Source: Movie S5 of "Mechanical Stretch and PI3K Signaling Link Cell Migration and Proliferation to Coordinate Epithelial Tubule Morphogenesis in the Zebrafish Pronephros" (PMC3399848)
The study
The authors film the pronephros (the embryonic kidney) in living, anaesthetised zebrafish and study how migration, stretch and proliferation of its epithelial cells are related, using chemical inhibitors, tubule obstruction, mutants and a computer model.

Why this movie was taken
It is one of three recordings made at different times after adding 30 µM LY294002, a PI3K inhibitor; this one is 48 h after addition. The fish is an ET11-9 transgenic (krt8:EGFP enhancer trap) at about 3.5 to 4 dpf. Green is GFP in pronephric epithelium; the paper mostly calls the ET11-9 domain distal tubule, but one legend calls the traced cells proximal tubule. Some skin cells in these fish also express GFP. Each frame is a flattened confocal z-stack (40X lens), one every 20 min, 28 frames (about 9 h). Head to the left. No clock or scale bar is visible in the first and last frames. A grey bar divides the picture; the lower part is black in those two frames and is not explained.

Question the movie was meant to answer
How do the GFP-positive tubule cells behave, individually and as a group, after this length of inhibitor exposure?

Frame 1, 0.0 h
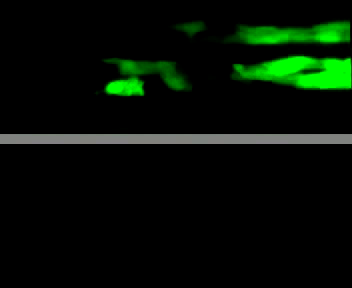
The zebrafish pronephros is a pair of epithelial tubes that modify filtrate from a glomerulus near the head and carry it back to the cloaca. Earlier work showed that its epithelium migrates as a connected sheet toward the head, helped by luminal fluid flow. Cells crawl on their basal side while junctions keep the tube sealed; the proximal part folds up, and the more distal epithelium is stretched and proliferates. PI3K commonly supports lamellipodia, polarity and survival, so LY294002 tests whether tubule cells still advance, and still advance together, without that signal, although the drug also hits other kinases such as mTOR.

After 48 h of drug, the GFP-positive epithelium looks discontinuous. Two elongated GFP-positive bands, possibly the paired tubules, run tailward and taper or fade toward the head. Ahead of the brighter band, across a gap without detectable GFP, lie a compact bright cell or small cluster and dimmer, drawn-out pieces. These could be tubule cells separated from the sheet, but GFP-positive skin cells or a stretch of tubule with weak expression would look similar in a flattened stack. The dark slit within the brighter band may be lumen or a space between cells. One frame cannot show migration, so the test is whether these pieces move independently of the bands.

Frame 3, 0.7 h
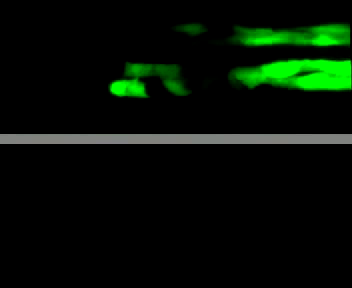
The main GFP-positive epithelium still creeps toward the head after 48 h of LY294002, but its parts do not advance equally. Within the brighter band, the bright mass on one side of the slit moves headward more than its partner across the slit, and the dim front changes from an angular tip to a rounded, slightly more forward end. Patches in the other band also shift a little headward. Basal crawling with residual or PI3K-independent protrusion could drive this, although pushing from epithelium behind would look similar.

The pieces ahead behave differently. The compact bright cell or cluster first draws into a point toward the head, then rounds up, while the dim piece beside it steadily withdraws its headward process. Their headward edges retreat as the bands advance, so whole-fish drift along the body cannot explain both. That favours cells moving independently of the bands, with unstable protrusions. A narrow GFP-positive strand joins the two pieces, so they may be coupled to each other. Motile GFP-positive skin cells remain possible. The gap persists.

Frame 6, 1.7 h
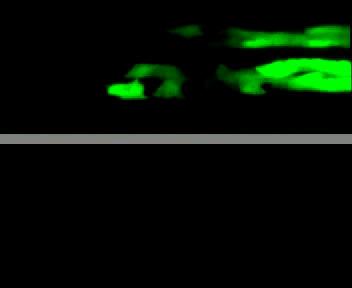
The dim front of the brighter band throws out protrusions in several directions while staying broadly joined to the epithelium behind it. Its tip advances steadily and narrows into a headward process, while its body drops into a lobe that broadens and, by the end, curls a short tip back toward the tail. A notch deepens behind this lobe, but only on the band's flank; along the rest of the border the lobe abuts the bright mass without a dark gap. Probably one or a few cells are protruding headward, sideways and tailward while adhesion holds at the rear, although an overlapping GFP-positive skin cell could look similar.

Both sides of the slit now advance by similar amounts, less than the dim tip. The other band and the small piece ahead of it also move headward. The compact cell or cluster becomes angular but barely advances, whereas the arched piece beside it draws its tailward limb forward and broadens its foot. The earlier retreat of these pieces was therefore not sustained, but their unequal movement still argues against simple drift.

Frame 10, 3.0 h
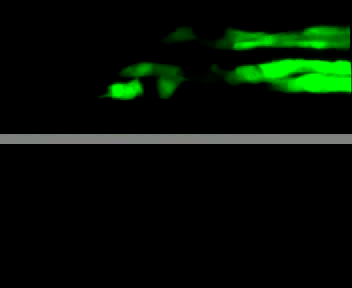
The dim front of the brighter band pulls its sideways lobe back in: the curled tip disappears first, then the body rounds up and settles in line against the bright mass. Adhesion probably held while cortical contraction retrieved an unproductive protrusion. Its headward process lengthens quickly, then stalls, thins and slightly shortens, so protrusion produces little net advance here. The bright mass behind it blunts and does not advance.

The other band advances along its visible length, but its front and middle cover two to three times the distance of the bright patch farther back. This graded advance suggests local stretch or rearrangement rather than uniform pushing. The small piece ahead of it advances too.

The compact cell or cluster sends out a fine headward process, but its body hardly follows. The arched piece extends headward late, while its foot narrows. A faint strand trails from it into the gap, so a thin GFP-poor connection remains possible. Skin-cell identity is still not excluded.

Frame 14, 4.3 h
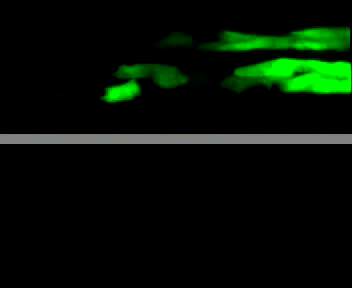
The front of the brighter band trades one protrusion for another without gaining much ground. Its thin headward process is gone by 3.3 h, and the front then resolves into a blunt finger and a dimmer lobe spreading sideways and headward. These are probably at least two overlapping cells, so the lobe I described as retrieved may not belong to the same cell as the process. The bright mass behind slips slightly tailward late on, while the slit beside it widens. Local contraction or luminal swelling could do this.

The other band advances steadily, its tip extending toward the small piece and nearly closing the gap. Patches farther back keep advancing too, at about the same pace as in the last interval and still less than the front, so the band moves together while stretching.

The compact cell or cluster withdraws its process by 4.0 h, then inches headward with a short new one. The arched piece lengthens in both directions as its foot retracts and rounds toward the gap. Such tailward spreading could mean weak front-rear polarity. It could also be a gap-closing response: in zebrafish of about this age, tubule cells ahead of a laser-made gap reverse direction to close it (PMC6131511, PMC9322613). Neither can be assigned to PI3K loss without a control.

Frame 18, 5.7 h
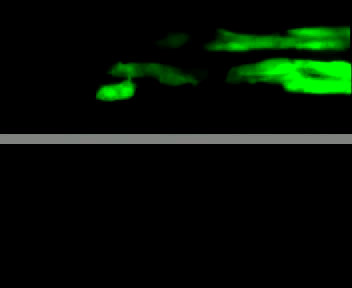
The tubule fronts lose ground after first gaining a little, so collective advance is still poorly sustained. The brighter band's finger and lobe merge into one tapering front that reaches headward until 5.0 h, then withdraws and blunts. A cell on its flank briefly sends its own process headward before flattening against the band. Behind them, bright epithelium fills the headward end of the slit, either because cells close together or because they overlap in projection. In the other band, the leading tip retracts after 5.0 h while its neighbouring arm has crept headward; the nearly closed gap reopens.

The compact cell or cluster moves front and rear together until 5.0 h, then stalls and rounds. The arched piece keeps lengthening both ways, its foot thinning into a tailward process. The narrow GFP-positive strand joining the two stays equally thin throughout but looks longer and brighter by 5.7 h, as the bodies on either side separate slightly. It could be a tether under tension or a thin overlap of cells.

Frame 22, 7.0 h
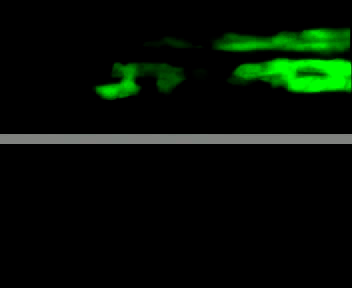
The other band's front keeps losing ground, and its retreat now reaches farther back, whereas the brighter band's front roughly holds position. In the other band, the leading tip withdraws tailward through the whole interval, its neighbouring arm follows and blunts, and brighter patches behind slip the same way. The brighter band and the pieces ahead show no matching tailward shift, so recoil or backward migration within this tubule is more likely than slippage of the whole fish. The brighter band's front reorganises: a cell rounds up and brightens, leaving a dim lobe beside it. Epithelium closes the last trace of the slit's tailward end, enclosing a straighter, darker space. This could be lumen, but cells shifting in the projection would look similar.

The pieces ahead change shape without advancing. The strand joining the compact cell or cluster to the arched piece thickens steadily into a broad bridge, which weakens the idea of a tether being drawn out and favours adhesion or overlap. The arched piece extends its tailward process until 6.0 h, then retracts it while its foot spreads sideways. The small piece ahead of the other band thins and lengthens both ways, widening its reach without clear polarity.

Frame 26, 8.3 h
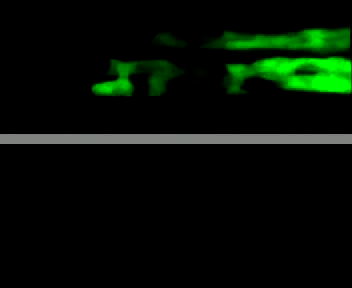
The brighter band's front again spreads sideways rather than forward, as it did near 1.7 h. Its dim lobe grows away from the band's axis from 7.3 h and by 8.3 h curls a foot back toward the tail, while the rounded cell beside it merges with it into one angular body. The neck to the bright mass thins and dims but holds. Because that mass moves headward meanwhile, the front is not simply being left behind; protrusion is active but poorly aimed, probably with adhesion retained at the rear. The slit becomes shorter and rounder, as expected if surrounding cells rearrange.

In the other band, the front sends out a faint headward process while its brighter body slips tailward. The small piece ahead contracts from both ends, so the gap stays open.

The compact cell or cluster inches headward, and the arched piece's foot swings the same way as it narrows. Their bridge thins again, so last interval's thickening was not lasting. These opposed movements still argue against whole-fish drift.

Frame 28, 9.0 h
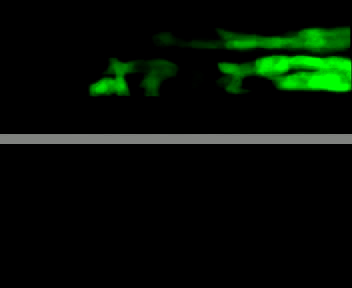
Most of the GFP-positive epithelium now moves headward together, but each part still moves by a different amount. In the brighter band, the rounded front cell draws into a headward point and its dim lobe follows while keeping its tailward foot. The neck to the bright mass stays dim but intact. Epithelium on the lobe's side of the slit advances more than its partner, and the slit lengthens headward and narrows, so its rounding last interval was temporary. Cells sliding past one another probably reshape it, though lumen collapse is possible.

In the other band, one arm extends headward and a faint process reaches the small piece, bridging the gap while the brighter body behind barely moves. This could be renewed contact or overlap in projection.

The compact cell or cluster inches headward and notches into two lobes. The arched piece retracts its tailward tip as its foot moves headward.

Over 9 h, these cells remain motile and often attached, but poorly coordinated. Without a control, that cannot be assigned to PI3K loss.

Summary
The pronephric tubule is a sealed epithelium whose cells normally migrate collectively headward; earlier work proposed that luminal flow supports this (PMC6131511). After 48 h of LY294002, the GFP-positive cells remain motile but gain little ground. From 0 to 1.7 h both bands creep headward, and the brighter band's front throws out a process and a sideways lobe. By 3.0 h the lobe appears to retract, and by 4.3 h the process has gone and a finger and a new lobe have formed. The other band advances until about 5.0 h, nearly reaching the small piece ahead, then its front and the patches behind go backward until about 7.0 h. From 7.3 h the brighter band's front spreads sideways again, and at 9.0 h most parts move headward. Over 9 h the brighter band gains less than half its own width and the other band roughly one width or less. The pieces ahead also end farther headward, the small one shifting most. Protrusion, adhesion and contraction probably drive these changes, although a shared drift may contribute to the net shift. No piece clearly breaks away, and no division is recognisable. GFP dims in most parts, probably by bleaching, so thin or weak links are easily missed.

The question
Partly answered. Individually, cells extend and withdraw protrusions headward, sideways and tailward (1.7, 4.3, 7.0 and 9.0 h). As a group, neighbouring parts advance unequally or in opposite directions, yet thin necks and bridges mostly persist, so coordination looks poorer than cohesion. In the companion recordings started 0 and 24 h after adding the drug, tracked GFP-positive cells go almost continuously headward, by about two or more tubule widths in 9 h; an untreated fish of similar age, filmed in another line and region, does much the same. The slow, reversing movement here therefore looks abnormal, and later than the drug's first effects. Directional movement is not abolished, unless fish drift accounts for the net shift. Gaps are already present at 0 h here and also appear in the 24 h recording, where the separated parts still advance, so a gap alone does not show that the sheet has broken. PI3K-inhibited zebrafish heart precursors likewise keep protruding but lose protrusion polarity and move slower (PMC10651176). This movie still cannot assign the behaviour to PI3K loss: no matched vehicle control was available, LY294002 hits other kinases, and some isolated pieces could be GFP-positive skin cells.

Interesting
1. The brighter band's front makes a lobe with a tailward-curling foot at about 1.7 h and again at 8.3–9.0 h. Repeated failed protrusion, perhaps with disturbed polarity, could explain this. I am moderately sure of the shapes but unsure that the same cell makes both. Mosaic membrane and F-actin labels, with and without drug, would test it.

2. The other band sends a process toward the small piece near 4.3 h, withdraws, and joins it in projection at 8.7–9.0 h. The gap may hold stretched, GFP-poor tubule, or separated cells may be regaining contact, as tubule cells do after a laser-made gap (PMC6131511). My confidence is low. Junction staining, unprojected stacks and laser cutting of the link would distinguish these.

3. The slit in the brighter band widens, becomes enclosed by 7.0 h, rounds, then narrows by 9.0 h. It could be lumen responding to fluid pressure, or a space opened and closed by cell rearrangement. I am confident that it changes, but not of its identity. An apical marker and injected filterable dextran would show whether it is lumen.

